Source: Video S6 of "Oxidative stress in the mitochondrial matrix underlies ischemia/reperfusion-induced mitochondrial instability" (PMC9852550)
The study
The authors grow confluent monolayers of neonatal rat ventricular myocytes on 22 mm coverslips, make the centre ischemic by laying a 15 mm glass coverslip on it for 1 h, then lift it off to reperfuse. They study mitochondrial membrane potential, glutathione redox state, calcium and electrical activity.

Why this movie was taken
It belongs to a set of voltage recordings from monolayers given glutathione monoethyl ester (GSH-MEE, a membrane-permeable glutathione; 5 mM, 3 h before and then during the experiment). This one is recorded upon reperfusion. Sarcolemmal membrane voltage is mapped with the dye di-4-ANEPPS and a 464-photodiode array, shown as one colour map; a change from blue to red means the cell membrane depolarizes. The monolayer is paced at 1 Hz, 3 V, by bipolar point electrodes at its edge. Processing can amplify noise where the signal is weak. Frame interval and scale are not stated.

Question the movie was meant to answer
How does electrical activity travel across a GSH-MEE-treated monolayer upon reperfusion?

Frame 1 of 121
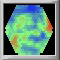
The system is a sheet of neonatal rat ventricular myocytes that normally behaves as one electrical tissue. When a stimulus depolarizes cells at the edge, Na+ channels open, and current passing through gap junctions brings neighbouring cells to threshold, so an action potential sweeps across as a front and each cell then repolarizes. An hour under glass has starved the central myocytes of oxygen and fresh medium. In other work, such ischemia collapses mitochondrial potential, opens ATP-sensitive K+ channels and makes cells hard to excite, and unstable mitochondria on reperfusion can favour block and reentry. The experiment asks whether extra glutathione, which should buffer reperfusion oxidants, changes how paced waves cross this zone.

At this moment the monolayer shows no clear, continuous wavefront. The di-4-ANEPPS signal reports the strongest depolarization in a small group of cells at one rim, a weaker depolarized patch near the roughly opposite rim, and the most polarized membrane along another edge. The rim patch could be a beat starting at the electrode or arriving from elsewhere; one frame cannot tell. The central cells sit at mixed, intermediate levels, which may mean uneven recovery, but weak dye signals with amplified noise would look similar, so conduction there remains unjudged.

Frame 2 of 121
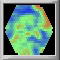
Excitation is probably moving through the better-preserved myocytes at the periphery and not yet entering the center. The depolarized group at the rim now extends as a band along the margin toward the edge that held the most polarized cells, and part of that edge has depolarized. Cells at the trailing end have already fallen back to an intermediate level. Depolarization at one end with recovery at the other is what a travelling action potential produces, as Na+ current recruits coupled neighbors and K+ currents repolarize the cells behind. One-way spread along the rim fits a passing wave better than a fresh paced beat, which should fan out both ways and inward, but two frames cannot settle this.

The opposite patch has weakened where it was, while cells further along toward the lower margin have depolarized mildly. It may therefore be a second, weaker front moving in the same rotational direction, although a fading activation is still possible. The central myocytes show only patchy, flicker-sized changes. They may be poorly excitable after ischemia, or their dye signal may be too weak to reveal conduction.

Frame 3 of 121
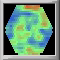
A third frame in the same sequence strengthens the case for a propagating action potential running counterclockwise through the peripheral myocytes. The strongest depolarization has advanced along the next stretch of rim, recruiting cells that were among the most polarized one frame ago. Cells behind have fallen to intermediate levels, and those at the far trailing end are now strongly polarized, as expected when K+ currents restore resting potential and Na+ channels can recover. Polarized rim cells still lie ahead, probably excitable and next in line.

A second, weaker front has moved on along the lower margin in the same rotational sense, with polarized cells ahead of it on the lower right flank, so the rim probably carries two waves. Neither has visibly turned inward: the center shows only patches no larger than the earlier flicker. Poor excitability or weak coupling after ischemia could hold the waves at the margin, though weak dye signal remains possible. Waves circling an unexcited center would be reentry, but neither has completed a circuit. Any benefit of GSH-MEE cannot be judged yet.

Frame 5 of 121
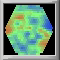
The peripheral myocytes now clearly carry two action potential waves, on nearly opposite sides of the sheet and both running counterclockwise. The first front has rounded the next stretch of rim and left the cells it activated earlier repolarized. The second has advanced from the lower margin into cells of the lower right flank that were strongly polarized, with recovered, probably excitable myocytes still ahead.

A single paced beat splitting around an obstacle would send its arms in opposite directions to collide. That is what paced beats do in the recording of an ischemic GSH-MEE monolayer from the same study, where they start at the lower margin and meet at the upper one. Two waves circulating the same way instead favour reentry, though neither has yet been followed through a full circuit. The first wave's inner part lags behind its rim portion, perhaps because conduction slows toward the injured zone. The center still shows no coherent front. If reentry is confirmed, GSH-MEE has not prevented it in this monolayer.

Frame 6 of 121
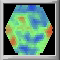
Both action potentials have advanced another step counterclockwise through the peripheral myocytes, still on nearly opposite sides of the sheet, which strengthens the reentry reading. The second front has just captured cells that were the most polarized on the rim one frame ago and are now the most depolarized, while the cells it came from have fallen to intermediate levels. That abrupt rise fits a Na+-driven upstroke in recovered membrane. The first front has also moved on, with its previous site fading more gradually, as slower repolarization would predict.

Ahead of the second front, the rim myocytes are broadly polarized, probably an excitable gap that lets it continue. Neither wave has yet been followed through a full circuit.

Inside the rim, the depolarized patch left behind by the first wave has barely moved, so those myocytes may conduct slowly or repolarize late. A polarized area now reaches inward from the opposite flank, perhaps shared recovery, but the center still shows no travelling front, and noise could contribute.

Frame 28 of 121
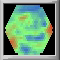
The two action potentials are now best explained as sustained reentry: they keep chasing each other counterclockwise through the peripheral myocytes, around a center with no coherent wave. Since frame 6 each front has completed about four half-turns, roughly one every five and a half frames, so each has been round the whole loop about twice. They again sit on nearly opposite sides, almost as before, so the rhythm sustains itself without a visible new beat from a fixed pacing site.

The broadly polarized rim ahead of each front suggests Na+ channels recover in time for two waves to share the loop. The lower margin swings only about half as far as the upper one, from slower or weaker activation or weaker dye signal.

Just before this frame, myocytes along the inner right flank depolarized while the outer right rim was still polarized, and their activity then joined the front arriving from the lower margin. Excitation may therefore cut through the border there as well as follow the rim. The inner upper-left patch behind the first wave has recurred, favouring delayed activation or repolarization over noise. Central block remains probable but unproven. GSH-MEE has not prevented reentry in this monolayer; without a control, a partial benefit cannot be judged.

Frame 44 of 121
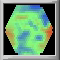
The two-wave reentry has neither drifted nor broken up. Both action potentials still travel counterclockwise through the peripheral myocytes, completing about three more half-turns since frame 28, and no separate beat from a fixed pacing site interrupts them. Broadly repolarized rim lies ahead of each front, so Na+ channels probably still recover in time. The lower margin depolarizes distinctly as a front crosses it, though with a smaller average swing than the upper margin.

As one front crosses the upper margin, a connected arm of depolarization curls inward from the upper right flank. At nearly the same time myocytes along the inner right flank depolarize, and their activity then runs outward into the lower right rim, which is still polarized until they reach it. The upper right rim, inner flank, lower right rim and right corner thus fire in turn, so a smaller counterclockwise circuit probably turns within the right border, although its inner link is weak.

The upper left inner patch again stays depolarized after the neighbouring rim recovers. An area left of center becomes more polarized as this interval ends, but a short fluctuation of weak signal could do the same. The deeper center shows no coherent wave, and GSH-MEE has not ended the reentry so far.

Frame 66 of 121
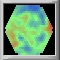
The paired reentry is still stable. Two action potentials keep circling counterclockwise through the peripheral myocytes, each reaching the other's former place after half a turn, with recovered rim ahead of both; about four more half-turns have passed, with no slowing. No beat spreads from a fixed site. In the paced recordings from the same study, 1 Hz beats arrive 30 frames apart. If this recording plays at that rate, each rim myocyte fires about every 0.18 s, more than five times as often as the pacer, so the stimuli probably find the tissue already excited or refractory.

The inward arm behind the upper-right front recurs, as does late depolarization inside the upper-left rim, so both probably reflect slow conduction or late repolarization in border cells. Along the lower-right flank, inner cells again depolarize about one frame before the adjacent rim and feed into it. This fits a local circuit in the right border that renews one rim front on every half-turn. The two rim waves could then be successive waves from that circuit, not two independent ones. The core's patches change shape without a travelling front, so core block remains likely but unproven. GSH-MEE has not restored paced conduction here.

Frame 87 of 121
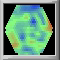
The paired reentry persists with little change in rate or path. Both action potentials still run counterclockwise through the peripheral myocytes, trading places about every five frames, and their near-matching positions here fit four such half-turns since the last note. Recovery therefore still keeps pace with rotation: each front meets repolarized rim cells whose Na+ channels are probably available again. No visible paced beat enters the loop.

In the core, a polarized band left of center and a stronger patch above center stay low for about six frames, a little over one rim cycle, while fronts pass along the adjacent rim. They may mark myocytes that did not fire, but a dip of this length is within what weak, noisy signal could produce. The firmer evidence that the core does not follow the rim is its small swing at the rim's rhythm, about a sixth of the rim's so far. That fits block or poor excitability, but weak dye signal would also reduce it. Lower-right inner cells again depolarize ahead of their rim and join the front there, so the border remains partly conducting. GSH-MEE has still not ended reentry in this monolayer.

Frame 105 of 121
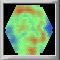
The same paired reentry continues: two action potentials still circulate counterclockwise through the peripheral myocytes, with each front taking over the other's position in about five frames, so there is no sign of slowing or termination. Strongly repolarized myocytes on the left and right flanks separate the waves, which suggests that Na+ channels still have time to recover before the next front. No paced beat visibly breaks into the loop.

Inside the lower-right border, myocytes again depolarize while much of the adjacent rim is still polarized. The active cells form a nearly continuous path from the upper right arm down the inner right flank, and a frame later they merge with the front on the lower right rim. Because this order has recurred with nearly every rim activation, it probably marks real conduction through the border and a local circuit there, although its inner part is weak and its fine shape is near the noise level. The core's polarized patches have weakened or been replaced by mild depolarization, which neither establishes nor excludes fixed block; slow, fragmented conduction in the core is also possible. GSH-MEE has not ended reentry here.

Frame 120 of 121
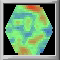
The paired reentry survives to the end of the recording. Both action potentials complete nearly three more half-turns counterclockwise through the peripheral myocytes, one running from the upper margin down the left flank while the other climbs the right flank. Each half-turn now takes about 5.2 frames, against about 5.5 at the start, so the rotation has quickened by about 5 per cent. Faster conduction or shorter refractoriness as the tissue recovers could explain this, but the movie cannot separate them. Because two waves share the loop, each rim myocyte fires twice per rotation, which probably helps keep the pacer from capturing.

Left of center, a polarized patch has returned while a front passes down the neighbouring rim. It shifts and reshapes within a few frames, so it could be variable block or only noise in a weak signal. Inner lower-right cells again depolarize before their rim, supporting conduction through the border and the local circuit on the right flank. GSH-MEE neither prevented nor ended reentry here, but without a control this cannot exclude a partial benefit.

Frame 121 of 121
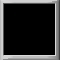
The myocytes' behaviour cannot be read at this last step, because the whole voltage map goes blank at once. That is the recording ending, not the monolayer falling electrically silent: quiescent cells would still be mapped, as they are between beats in the paced recordings of this study, which end on the same blank map. A terminating reentry would show a front blocking or colliding first.

The last readable state therefore stands. One frame earlier, two action potentials still occupied opposite margins of the sheet, with repolarized myocytes on the right flank available to be re-excited, so the paired reentry was ongoing when observation stopped. Whether it later ended by itself or yielded to the pacer is unknown. In this monolayer, GSH-MEE did not restore a single paced wave crossing the sheet during the recorded reperfusion. The core's patchy voltage leaves the choice between functional block and slow, fragmented conduction unresolved, and a comparison with untreated monolayers is needed to judge any partial protection.

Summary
Neonatal rat ventricular myocytes conduct as one sheet: Na+ current fires each cell, gap junctions bring its neighbours to threshold, and repolarization lets Na+ channels recover. Here di-4-ANEPPS reports two depolarizing waves on roughly opposite margins, both running counterclockwise through the peripheral myocytes from frame 1 to frame 120. They make about 22 half-turns, each taking 5.5 frames at first and 5.2 at the end, so rotation quickens by about 5 per cent. In the paced recordings of the same study 1 Hz beats are 30 frames apart. If the frame rate is the same, a half-turn lasts about 0.18 s and rim myocytes fire at about 5.6 Hz, over five times the pacing rate. Repolarized myocytes ahead of each wave probably provide an excitable gap. With nearly every rim activation, inner right-flank myocytes fire before the lower right rim, in an order that suggests a smaller counterclockwise circuit within the right border. The core shows no clear travelling front, and its swing at the rim's rhythm is only about a sixth of the rim's. Its polarized episodes near frames 43–47 and 82–87 could be noise. Frame 121 is blank because the recording ends.

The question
In this GSH-MEE-treated monolayer, activity circulates as sustained, paired reentry instead of crossing as single paced waves. Frames 1–6 show the direction best. In the same study's ischemic GSH-MEE recording, paced beats start at the lower margin, split around an inexcitable center and meet at the upper margin; here no such beat appears. Reentry was already present in frame 1, so its initiation is unseen. GSH-MEE did not prevent or end reentry here. The movie cannot show why, whether the treatment helped partially, or how often this happens. That needs untreated monolayers and replicates, particularly because spontaneous reentry also occurs in neonatal rat cardiomyocyte monolayers on glass without ischemia (PMC4452796). The ischemic boundary is not marked, so equating the quiet core with injured tissue is an inference, although it resembles the inexcitable center of the ischemic recording in position and extent.

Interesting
First, two waves share the rim with little change. They may be independent waves around a central obstacle, or successive waves from one circuit on the right flank that need almost two cycles to travel round the rim. I am confident of the pairing and moderately confident of the right-flank order, less of its cause, because the inner link is weak. Faster mapping, then a small lesion or local block on that flank, would test it: stopping a driving circuit should stop both waves.

Second, rim depolarization lasts about 2.3 frames at half height, against about 4.6 in the paced recording made without ischemia. Rate-dependent action potential shortening probably helps the waves fit the loop, but different display scaling may exaggerate the difference. Action potential recordings during pacing near 5.6 Hz, before and after ischemia, would separate rate from injury.

Third, the core hardly follows the rim. In other work, mitochondrial instability under oxidative stress makes cells inexcitable and blocks conduction as a metabolic sink (PMC4099963), which could act here. My confidence is low because weak dye signal would look alike. Simultaneous voltage and mitochondrial-potential imaging, with and without glibenclamide to block ATP-sensitive K+ channels, would test it.

